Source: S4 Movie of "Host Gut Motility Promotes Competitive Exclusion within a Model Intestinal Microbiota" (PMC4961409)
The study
The authors colonise germ-free zebrafish larvae with one or two bacterial species native to the zebrafish gut, Aeromonas veronii and a Vibrio strain, and use light sheet fluorescence microscopy, plating and modelling to study how the populations behave inside the living intestine.

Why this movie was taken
It is part of the basic description of each species alone in the gut. A 6 days post-fertilization larva, given only Aeromonas at 4 days, is filmed live in a single optical plane of the intestinal midgut. The larvae are anaesthetised and held in agar at 28°C. The bacteria carry dTomato, made constitutively from the chromosome, shown here in grey (bright = fluorescence). The paper notes that intestinal mucus can also give an autofluorescent haze. Single panel; the orientation of the fish is not stated. The printed clock runs from 0.00 to 4.89 seconds over 165 frames, about 0.03 s apart. Scale bar 50 µm.

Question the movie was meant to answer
How are Aeromonas cells arranged in the midgut, and how much, if at all, do they move over a few seconds?

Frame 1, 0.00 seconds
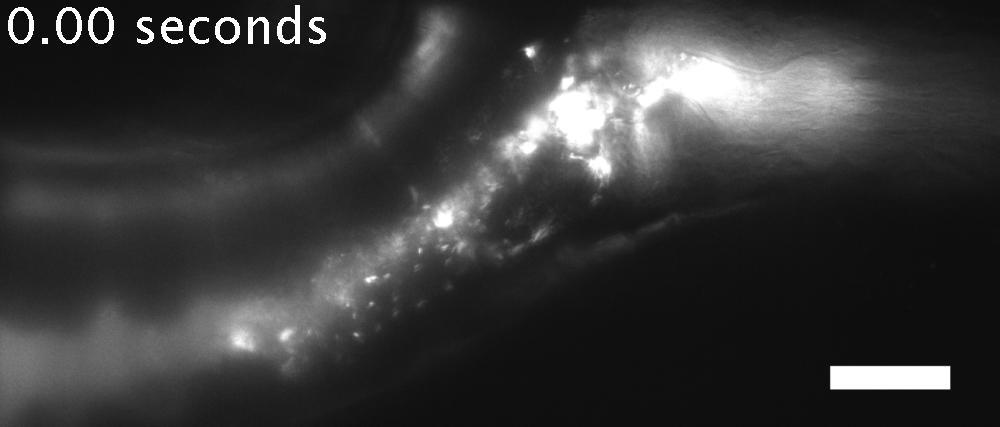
The Aeromonas population fills part of the midgut lumen, a mucus-containing tube lined by a single-layered, folded epithelium and wrapped in muscle whose contractions mix and push the contents. The larva was germ-free until two days ago, so every bacterium here should descend from the Aeromonas cells it was given. Each makes dTomato constitutively, so signal reports where bacteria are and roughly how densely they are packed, not what they are doing. Aeromonas species generally swim with a polar flagellum, but cells bound to one another or held in mucus can travel only with their surroundings. The next five seconds test which condition prevails: swimming should send cells along independent paths, whereas gut motility should shift neighbours together.

At the start the population is already mixed. Much of the signal comes from dense aggregates, the rounded one about 25 µm across and, beside it, an elongated saturated mass, both too bright to resolve cells. Farther along the lumen, separate spots a few micrometres long, the size expected of single bacteria or small groups, lie scattered around smaller clumps. The smooth glow around them is probably mucus autofluorescence plus out-of-focus bacteria. A single frame cannot tell which cells are motile.

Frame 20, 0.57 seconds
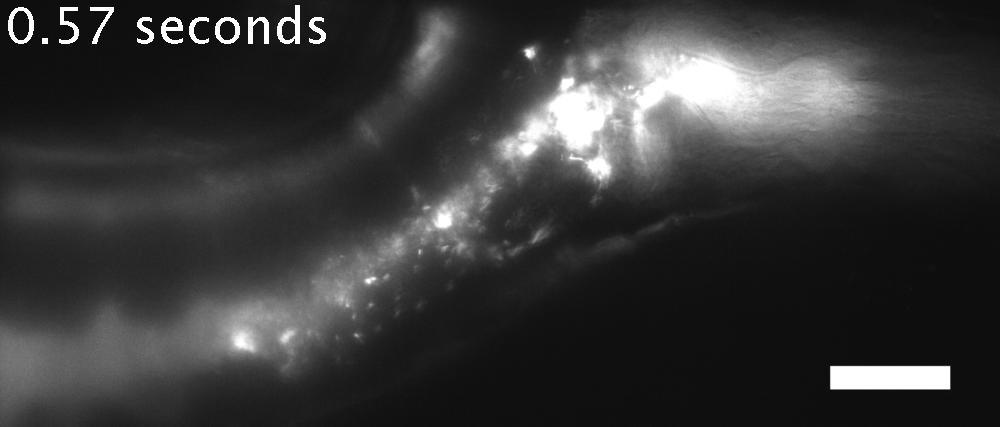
Most of the Aeromonas population stays put relative to its surroundings over this half second. The rounded aggregate, the smaller clump attached beside it and the elongated dense mass keep their outlines and spacing, as expected if their cells are held together, by adhesion to one another, by mucus or by both; the frames cannot say which. Most of the resolvable small spots also keep their places relative to the clumps. Flagellated bacteria elsewhere commonly swim at tens of micrometres per second, so a free swimmer could have crossed 10 µm or more by now. These spots are therefore probably trapped or simply not swimming, although swimmers within the blurred glow could go unseen.

Bacteria and gut wall do shift together, by about half a micrometre across the gut, and tissue beyond the gut shares that shift, so it is probably a small movement of the larva and not a contraction. At the lumen margins, a faint tuft and, on the opposite side, a pair of small spots move about 1 µm further, along the gut toward the rounded aggregate.

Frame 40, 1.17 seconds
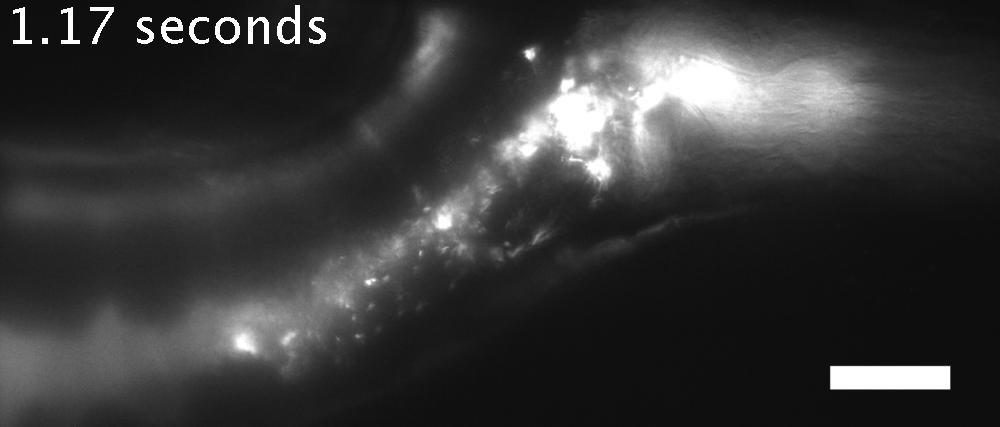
The large Aeromonas bodies remain in place relative to one another for a second half-second. The rounded aggregate, the clump beside it and the elongated dense mass keep their shapes and spacing, so their cells still behave as cohesive bodies. Most of the small separate spots also stay beside the same neighbours, now for over a second, which strengthens the case that few of the resolvable cells are swimming freely.

Stillness alone does not prove attachment. A non-swimming bacterium in watery fluid would diffuse only about a micrometre in this time, hard to see here, so trapping in mucus and simple lack of swimming both remain possible.

At the lumen margins the slow slide continues: the pair of small spots has now gone about 2 µm toward the rounded aggregate and the tuft on the opposite side about 1.5 µm, while spots in the middle of the lumen have not followed. The two spots of the pair travel side by side, as cells carried on shared mucus or epithelium would and as independent swimmers would not. The group at the far end of the scatter has begun to creep the same way. No squeeze of the wall is evident.

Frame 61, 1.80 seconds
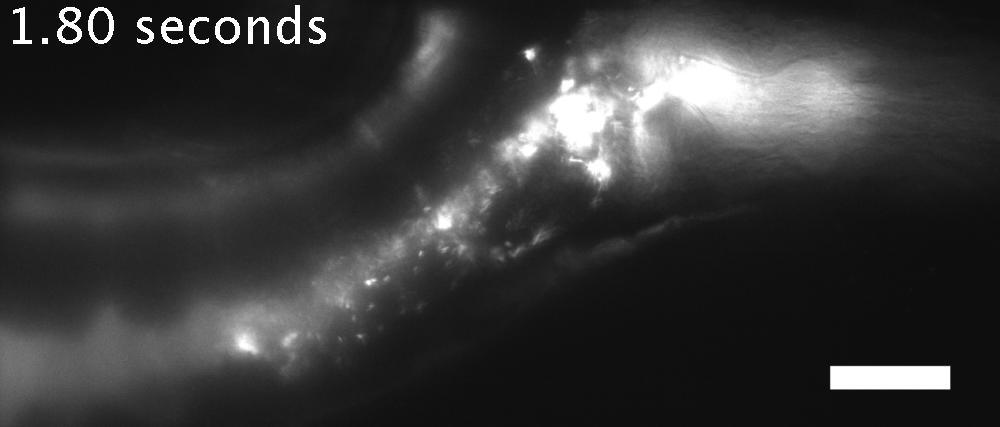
The main Aeromonas clumps stay fixed relative to one another for another 0.6 seconds: the rounded aggregate, its attached clump and the smaller clumps beside it keep their shapes and spacing. One isolated bright spot is informative. It sits well clear of the rounded aggregate, yet keeps its position relative to it through the interval. If it is a bacterial cluster, cohesion with the main aggregate cannot explain its stillness; mucus or contact with the epithelium probably holds it, or its cells are not swimming. It could also be an autofluorescent host cell or debris.

The margins of the lumen behave differently. The tuft and the opposite pair of spots each slide about another micrometre toward the rounded aggregate, at under 2 µm/s, far below usual swimming speeds. Because both margins move in the same direction along the gut while the bacteria between them do not, the slide probably belongs to the wall surface or the mucus on it. The wall shows no squeeze, so a strong contraction is still absent, but the gut is not completely still.

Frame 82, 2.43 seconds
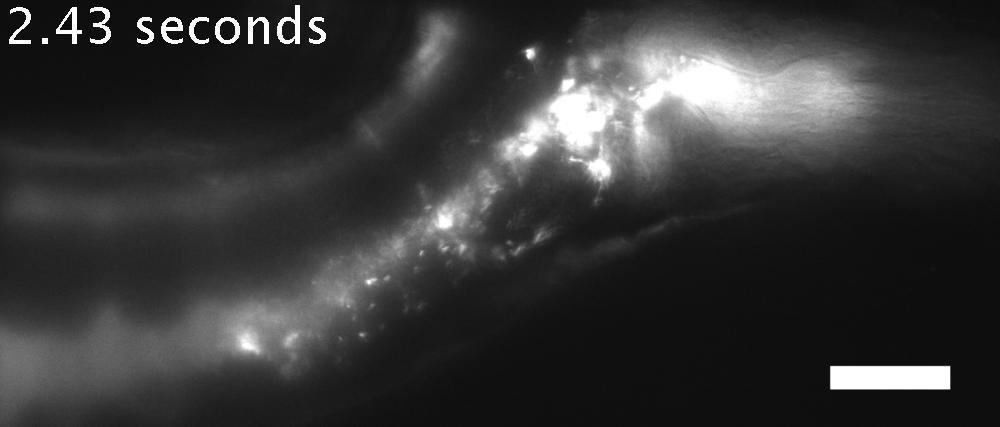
The large Aeromonas clumps again hold their arrangement, now for nearly 2.5 seconds. A telling structure is the small clump attached beside the rounded aggregate: a thin strand only a few micrometres wide projects from it and keeps its shape and direction throughout this interval. A loose chain of cells in moving fluid should bend or sway, so local flow is probably very weak, or mucus or cell-to-cell adhesion stiffens the strand. The frames cannot separate these.

Elsewhere the bacteria are being carried. The group at the far end of the scatter creeps nearly 1 µm toward the rounded aggregate in this interval and has covered about 2 µm in all, without breaking up. At the margins, the tuft and the opposite pair of spots have each gone about 4 µm, yet spots only about 10 µm from the pair have stayed behind. Neighbours moving together, slowly and along the gut, fit transport on mucus or wall better than swimming. The small shared shift of the whole field has also begun to reverse, as a movement of the larva might.

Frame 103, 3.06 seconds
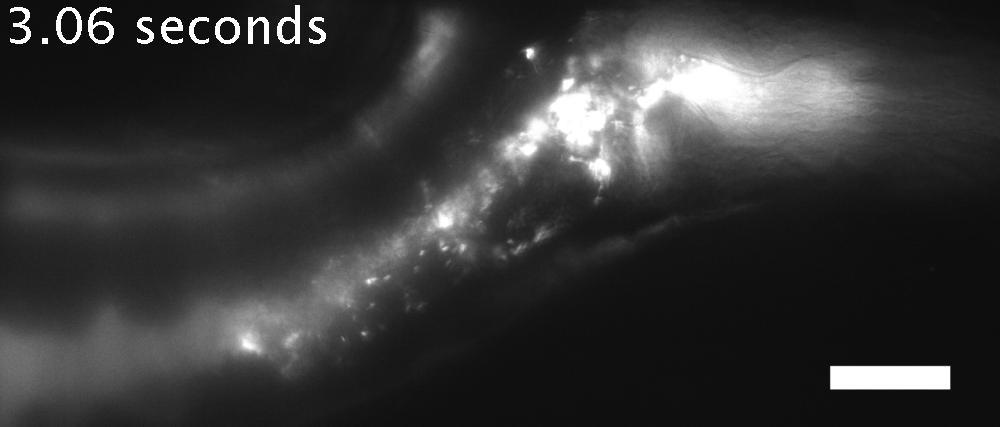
The large Aeromonas groups still show no rearrangement among themselves after three seconds: the rounded aggregate, its attached clump with the thin strand, and the isolated bright spot keep their shapes and spacing. The margins keep sliding. The tuft moves nearly 1.5 µm more and the opposite pair of spots about 1 µm more, so the pair is closing on a stationary spot ahead of it. The tuft also grows sharper and begins to look branched, and a faint meshwork starts to show at the outer end of the darker pocket. Such gradual sharpening fits structures entering the optical plane as tissue or mucus moves, and not cells swimming in.

No strong contraction occurs. In zebrafish larvae of this age, contractions recur about twice a minute in the posterior intestine (PMC11708011), so three seconds without one is unsurprising, and the slow slide may be part of such a cycle. Bacterial division takes far longer than this film, so the clumps must have been built by earlier growth, adhesion or gut-driven packing, which these frames cannot distinguish.

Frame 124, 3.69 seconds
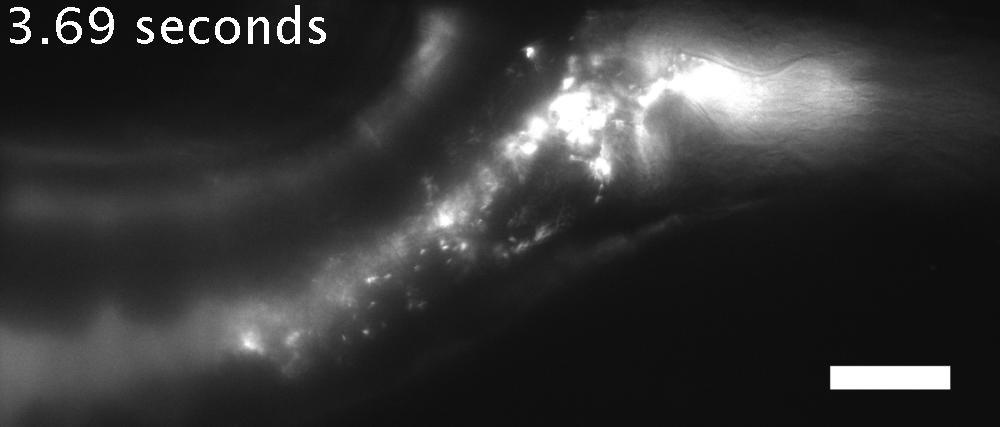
The Aeromonas clumps keep their positions relative to one another, but the tissue holding them is now visibly passing through the optical plane. A faint meshwork emerges at the outer end of the darker pocket, the tuft at the lumen margin opens into a branched shape, and the short tail beyond the strand-bearing clump resolves into separate dots a few micrometres apart, each probably a cell or a few cells. The strand itself dims, and dark notches appear in the rounded aggregate. These changes happen together and gradually, so tilt or depth movement explains them better than cells joining or leaving.

Fine dark lines, probably folds or borders of the epithelium, cross the glow beside the elongated dense mass and keep their place relative to it, so the wall there is not being squeezed. The tuft slides more than 1 µm further and the opposite pair almost 1 µm. The gut is therefore deforming locally, or its mucus is slipping, without a strong contraction, and no cell moves in the independent way a swimmer would.

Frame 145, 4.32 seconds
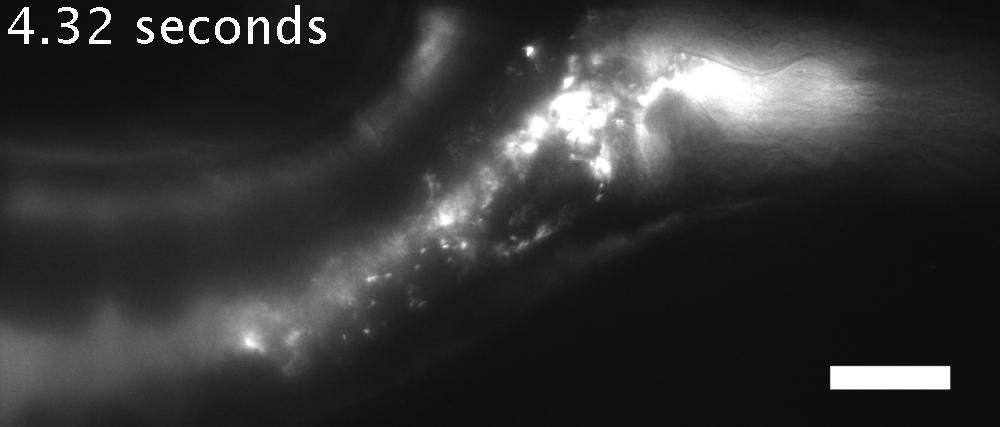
The Aeromonas population continues to divide into still and slowly carried parts. The rounded aggregate, its attached clump and most spots in the middle of the lumen keep their neighbours, now for more than four seconds. The bright group at the far end of the scatter is not as still: it creeps about another half micrometre toward the rounded aggregate and has covered more than 3.5 µm since the start. Stability therefore does not extend evenly along the imaged stretch of midgut. The group stays compact as it goes, so its cells are held together or embedded in the same mucus.

At the margins, the tuft slides about 1 µm more and the opposite pair a little less, in the same direction as before. The meshwork at the outer end of the darker pocket and the tail dots stay in view, so these are lasting structures brought into the plane, not flickering swimmers. The wall shows no squeeze, so strong contraction-driven transport remains untested, although slow transport is under way.

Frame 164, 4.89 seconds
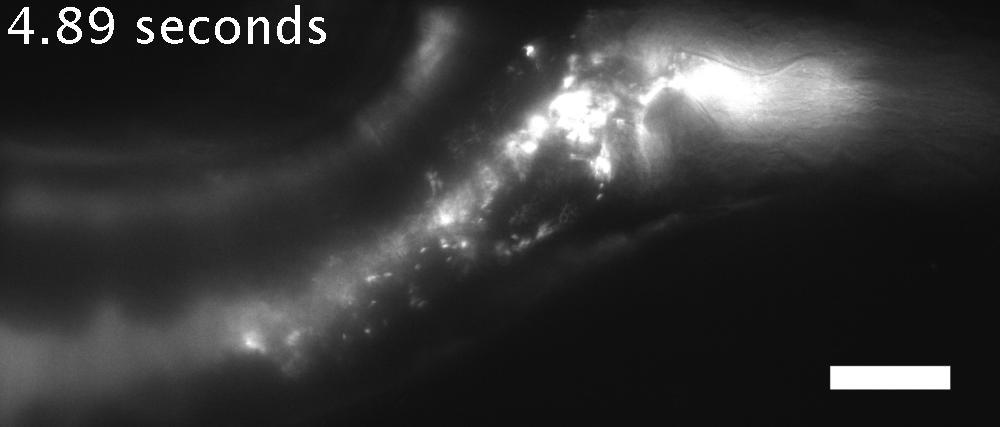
The large Aeromonas clumps end the film arranged much as they began, but the bacteria around them have been shifted. The group at the far end of the scatter finishes about 4 µm nearer the rounded aggregate, and at the lumen margins the pair of spots and the opposite tuft finish about 7 and 8.5 µm along the gut in the same direction. The pair and the far-end group slow in this last half second. The short row of dots beyond the strand-bearing clump keeps its spacing and direction, so even these few cells, barely joined to the clump if at all, are probably held by mucus or adhesion, or are not swimming.

Over five seconds, then, swimming does little to redistribute the resolvable cells; slow movement of mucus or gut wall does more. Faint or slow swimmers, and any inside the bright haze, are not excluded. A cohesive population like this would probably be carried as whole clumps when the gut contracts strongly, which could make it prone to sudden expulsion, as related work on aggregated gut bacteria reports (PMC7112236); no strong contraction occurred here.

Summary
In this larva, *Aeromonas* forms a mostly cohesive population in the midgut lumen, within a mucus-containing tube lined by folded epithelium. Constitutive dTomato reports where cells are, not their activity. At 0.00 s, dense aggregates, smaller clumps and scattered spots are already present, so earlier growth, adhesion or gut-driven packing must have built this arrangement. From 0.00 to 4.89 s, the rounded aggregate and the isolated spot keep their relative positions, and no clump visibly breaks up or merges.

The whole field, including tissue beyond the gut, drifts about 1 µm across the gut by 1.5 to 1.8 s and then back, probably a movement of the larva. On top of this, the far-end group creeps about 4 µm toward the rounded aggregate, and at the lumen margins a tuft and, opposite it, a pair of small spots slide about 8.5 and 7 µm the same way. Spots in the middle of the lumen stay behind. From about 2.5 s, a meshwork in the darker pocket and a branched tuft come into focus. The wall surface or its mucus therefore probably moved slowly, without a strong contraction.

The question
The movie answers the arrangement clearly and the movement largely. *Aeromonas* sits mainly in dense clumps, with a minority of small spots that are probably single cells or small groups. Most spots that can be followed throughout move less than 2 µm relative to the clumps. Those that move further mostly go slowly, below about 2 µm/s, and in company, so they are probably carried. No spot swims along its own path, whereas *Vibrio* filmed at the same frame rate in another larva shows many such paths. A swimmer as bright as the faint resolvable spots and faster than about 10 µm/s should have been seen in the scatter; fainter, slower or haze-hidden swimmers are not excluded. Related work also describes *Aeromonas* as lacking motility within the gut (PMC7112236).

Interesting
1. The margins of the lumen slide while its centre stays put. The folded wall may be shortening along its length, perhaps as part of the contraction cycle, or mucus may be slipping along it; the central clumps may be anchored or lie at another depth. I am confident of the movement, not its cause. Filming bacteria with a labelled wall and mucus, in three dimensions and for over a minute, would separate these.

2. The far-end group creeps at about 1 µm/s without breaking up, which suggests that its cells share mucus or adhere. In another *Aeromonas*-only larva filmed for minutes, a dense mass is carried tens of micrometres back and forth, so the same cohesion may make clumps travel whole. Confidence is moderate. Mucin staining, or strains lacking candidate adhesins, could test what holds them.

3. The tail beyond the strand-bearing clump resolves into separate dots after about 3 s, while the strand dims. A change of depth probably explains both, and the dots may be cells lined up along mucus. Confidence is low to moderate. Fast volumetric imaging would test it.

